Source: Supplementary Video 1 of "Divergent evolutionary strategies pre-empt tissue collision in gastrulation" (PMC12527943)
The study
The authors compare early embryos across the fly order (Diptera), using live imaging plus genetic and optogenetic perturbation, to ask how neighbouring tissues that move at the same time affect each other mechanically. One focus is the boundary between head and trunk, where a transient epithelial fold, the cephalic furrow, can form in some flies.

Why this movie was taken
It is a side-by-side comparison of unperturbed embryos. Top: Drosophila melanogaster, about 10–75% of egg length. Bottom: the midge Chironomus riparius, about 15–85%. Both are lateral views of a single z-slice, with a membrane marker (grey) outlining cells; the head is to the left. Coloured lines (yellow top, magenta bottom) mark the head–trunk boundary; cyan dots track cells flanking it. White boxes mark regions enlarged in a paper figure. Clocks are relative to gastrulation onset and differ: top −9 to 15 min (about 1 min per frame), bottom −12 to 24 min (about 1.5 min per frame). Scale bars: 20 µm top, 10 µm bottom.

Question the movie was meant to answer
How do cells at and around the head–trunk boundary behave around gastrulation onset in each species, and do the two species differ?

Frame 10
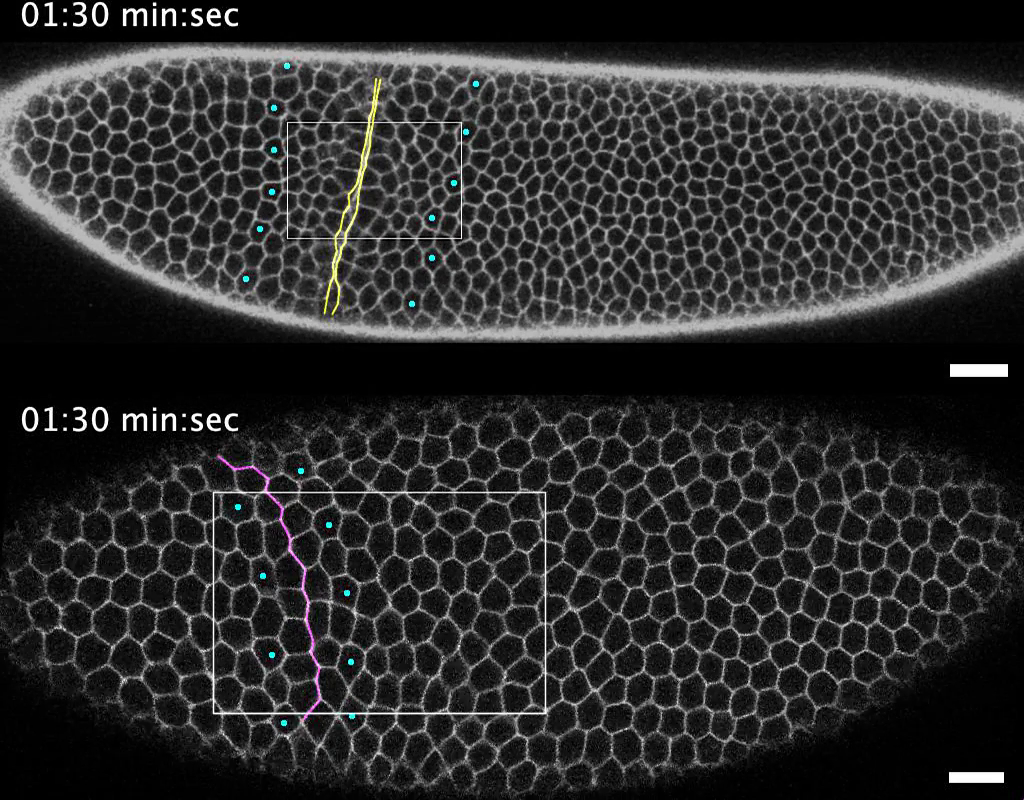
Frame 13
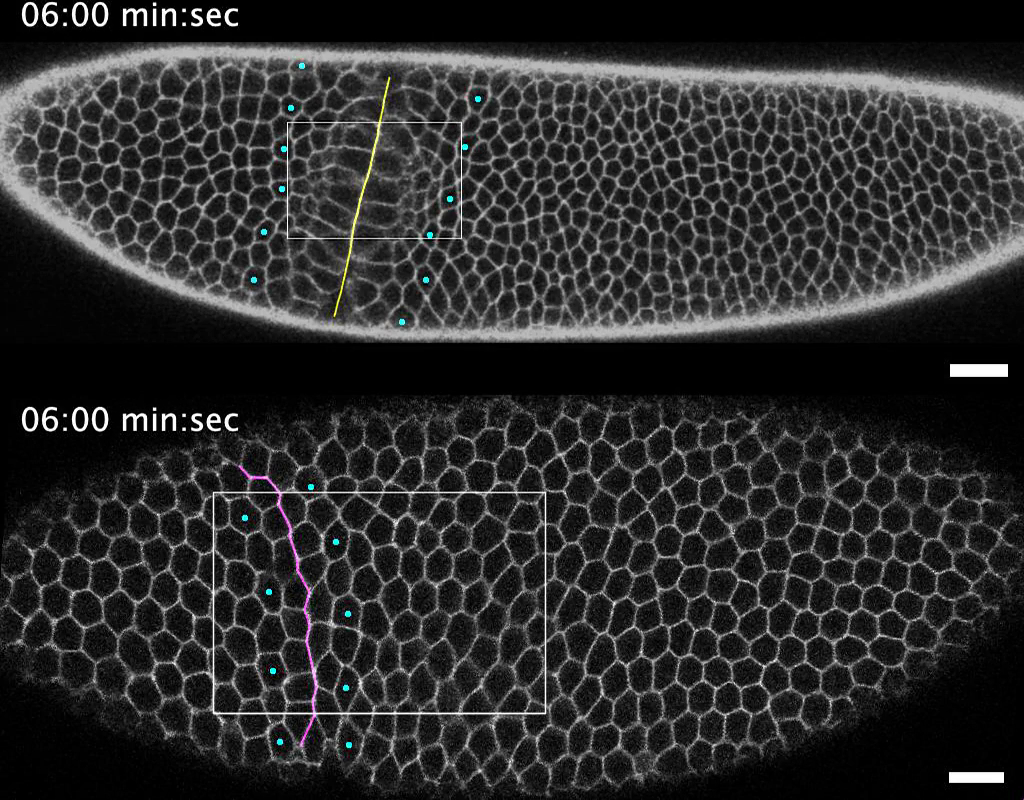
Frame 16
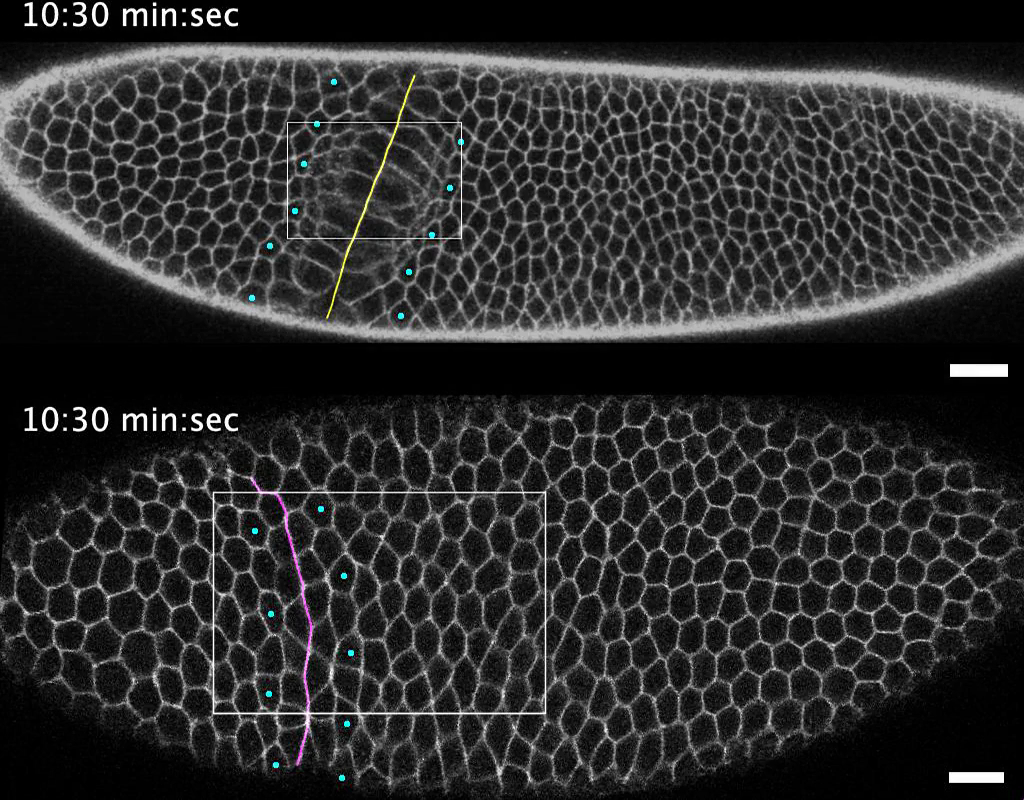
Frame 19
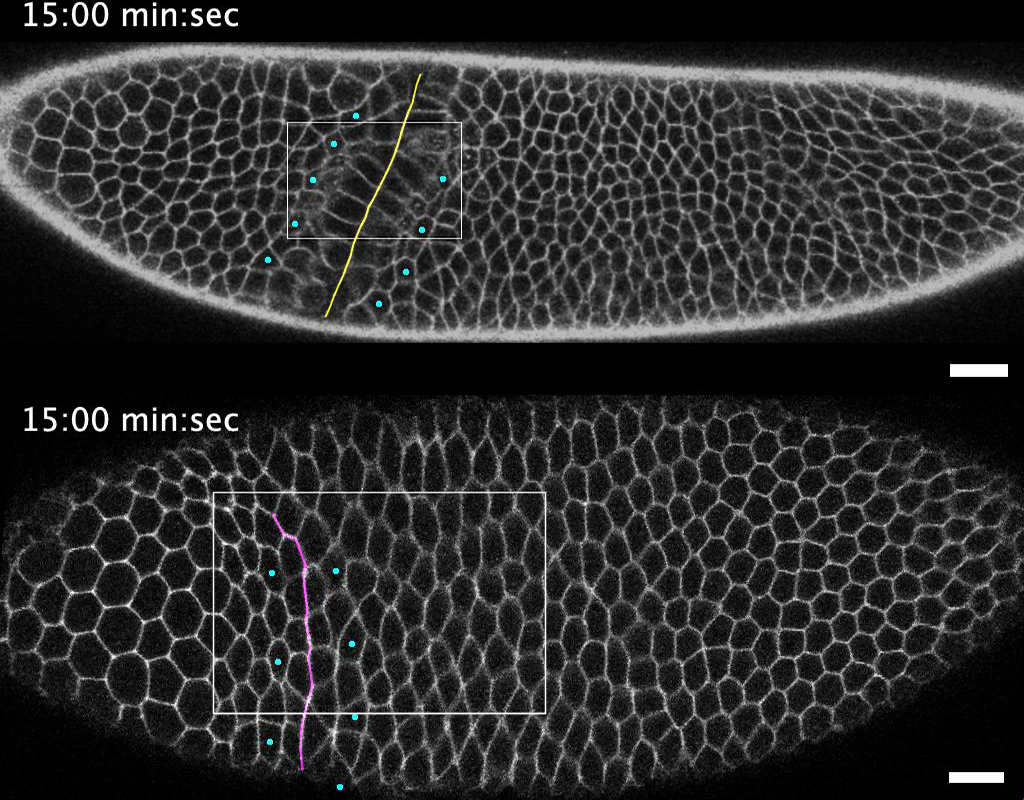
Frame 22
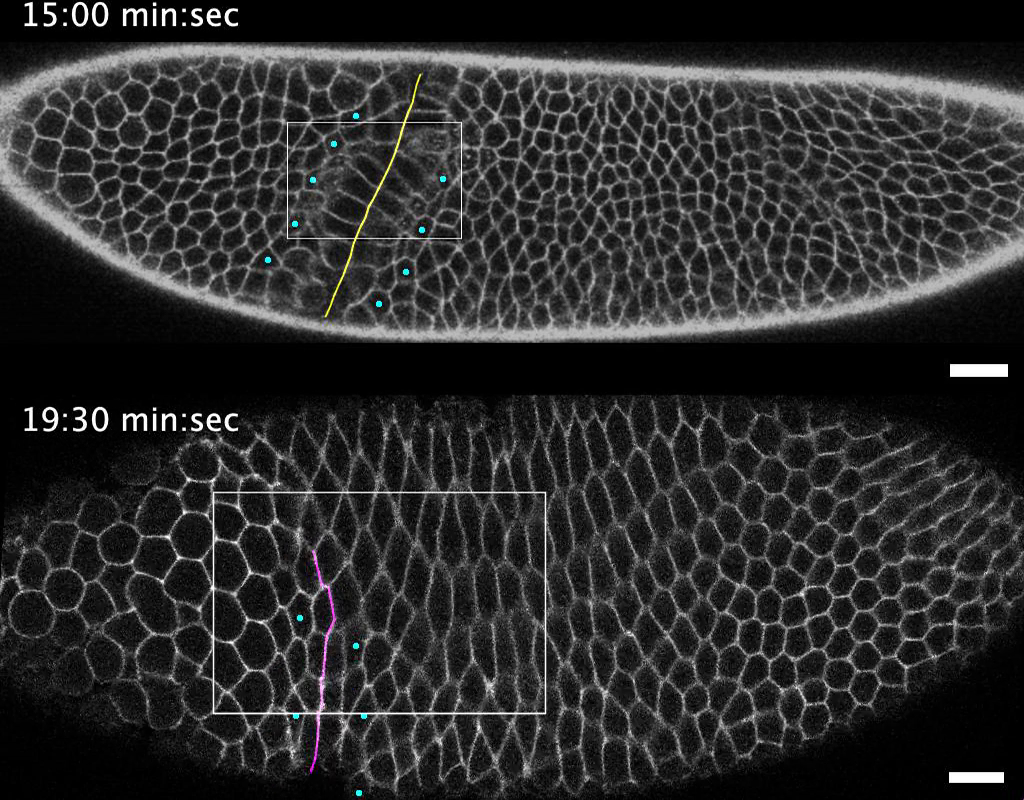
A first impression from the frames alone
The Chironomus boundary may act as a slip interface, shearing by several cell widths without folding or tearing. Trunk cells slide ventrally past head cells so that original dorsal partners end up offset by about 20 µm, while spacing across the boundary is only about 11–14 µm and the drawn interface stays continuous and smooth. Such shear needs either strong cell shape shear or neighbour exchange along the boundary. If exchange is concentrated there, the boundary would be a low-friction sliding line, a way of accommodating relative tissue motion that differs from both a fold and out-of-plane division. The motion is seen; localisation of slip to the boundary is inferred.

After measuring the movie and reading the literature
Midge head–trunk boundary deforms smoothly; no slip line found
In one midge embryo the trunk cells move ventrally past the head cells, but the speed changes gradually over many cell rows and most tracked neighbours stay together across the boundary, so the line shows no sign of acting as a sliding surface larger than about half a cell.

First, what could not be tested: a second Chironomus embryo (Supplementary Video 9 shows the same one), and the forces or adhesion at the boundary, since only membranes are labelled.

As the midge gastrulates, its trunk ectoderm moves ventrally while the head, about to divide, lags. The first reader asked whether the line between them is a low-friction sliding surface. The relative motion is real: from gastrulation onset to 24 min the authors' trunk dots gain 15–19 µm on the dorsal head dot, with no fold visible.

The reader's own refuting test was a smooth velocity gradient and no excess of neighbour exchange at the line. I segmented and tracked the sheet; links agreed with the authors' dots in 108 of 112 testable cases. Ventral speed rises smoothly from about 0.5 µm/min in the head to 4.2 µm/min in the trunk over some 70 µm. The fitted step at the line is −0.09±0.05, 0.08±0.08, 0.22±0.10 and 0.00±0.17 µm/min in successive windows, while an injected 1 µm/min slip is recovered. Over 18 min the step sums to −0.7±1.7 µm. A similar profile detects the Drosophila furrow as a sharp jump.

Neighbours mostly stay together. Two of 48 crossing contacts were lost per 6-min window, as elsewhere, and 8 of 9 tracked ones survived 18 min. Within 13 µm of the line, change of cell shape accounts for 0.86±0.10 of the strain over that time (27 cells), and cells on both sides become elongated along the dorsoventral axis.

Some results limit this. The 0.22±0.10 step is a weak hint of slip. By 21 min, 4 of 6 crossing contacts remain and the shape share falls to 0.71±0.13, so some rearrangement begins late. Small steps of about 1 µm appear a few rows inside the head. The trunk flank gives no usable partition late. Slip below about half a cell is not excluded.

The best reading, for this embryo, is a connected sheet strained between fast trunk and slow head. What pulls the trunk is inferred.

The authors knew of the ventral flow, which sets time zero, and report straightening and no fold. I found no velocity or exchange profile of this line in the figures viewed. The nearest paper, PMC11081494, shows Drosophila ectoderm stretched by the mesoderm without slippage. What remains new is one measured instance at this boundary in a fly without the furrow.

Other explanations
1. Boundary slip interface carrying most of the motion (about 4%). For: dots and bands become offset. Against: no reproducible velocity step, no cumulative step, no excess exchange at the line; injected slip is recovered.
2. Minor slip, under about half a cell (3 µm), on top of distributed strain (about 15%; compatible with the best explanation). For: 0.22±0.10 step in frames 17–21; 2 of 6 crossing contacts lost by frame 23. Against: cumulative step −0.7±1.7 µm; tiny counts.
3. Rearrangement or slip a few rows inside the head (about 8%). For: small positive steps at −7 µm (0.15±0.05 µm/min, frames 9–13) and cumulative at −14 µm (1.0±0.4 µm, frames 9–17); 4 of 31 and 4 of 11 contacts lost in far-head bins late; head shape share drops to 0.54±0.11 by frame 23. Against: steps are about 1 µm, fade later, and 40 position/window tests were made; mitotic rounding and division also change cell shape there; 247/260 far contacts retained.
4. Artefact of dots, drift or curvature (about 3%). For: single z-slice of a curved embryo. Against: independent tracking of all cells gives the same differential motion.

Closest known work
- PMC11081494 (opened, passages), nearest: in Drosophila, mesoderm invagination stretches the ectoderm along DV without cell slippage or passive rearrangement. Same: stretch without slip. Different: species, region, and it has twist mutants to test the cause. Left as new: a velocity, contact and shape measurement at the Chironomus head–trunk line, one embryo.
- PMC12527943 (source, opened): same movie; reports ventral flow as clock, straightening, no fold.
- PMC12527948 (companion, opened, passages): head–trunk compression and the furrow; no Chironomus slip or shear analysis in those passages.
- PMC5843464 (opened, passages): Drosophila flow fits an effective viscous sheet that smooths neighbour velocities, which would predict a ramp.
- PMC6677868 (abstract listing only): cell sliding in a simulation.

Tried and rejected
- Step test at ten positions in four windows (40 tests): no consistent slip line; isolated small steps listed under rivals.
- Cumulative step and contact gains: no boundary excess; crossing contacts gained 0 to frame 23, 1 by frame 24.
- Cell-shape versus rearrangement partition, added on checking: mostly shape to frame 21, less by frame 23, trunk flank unusable late.
- Positive controls: injected slip recovered; on the Drosophila half, a similar but separate script finds a real jump at the furrow, vx +0.42 to −0.48 µm/min between adjacent bins, frames 8–11. Later Drosophila bins have few cells and are not used. No positive control was available for real neighbour exchange.
- Supplementary Video 9 as replicate: rejected, same embryo.
- TV-L1 flow gave no output; first Drosophila script failed.

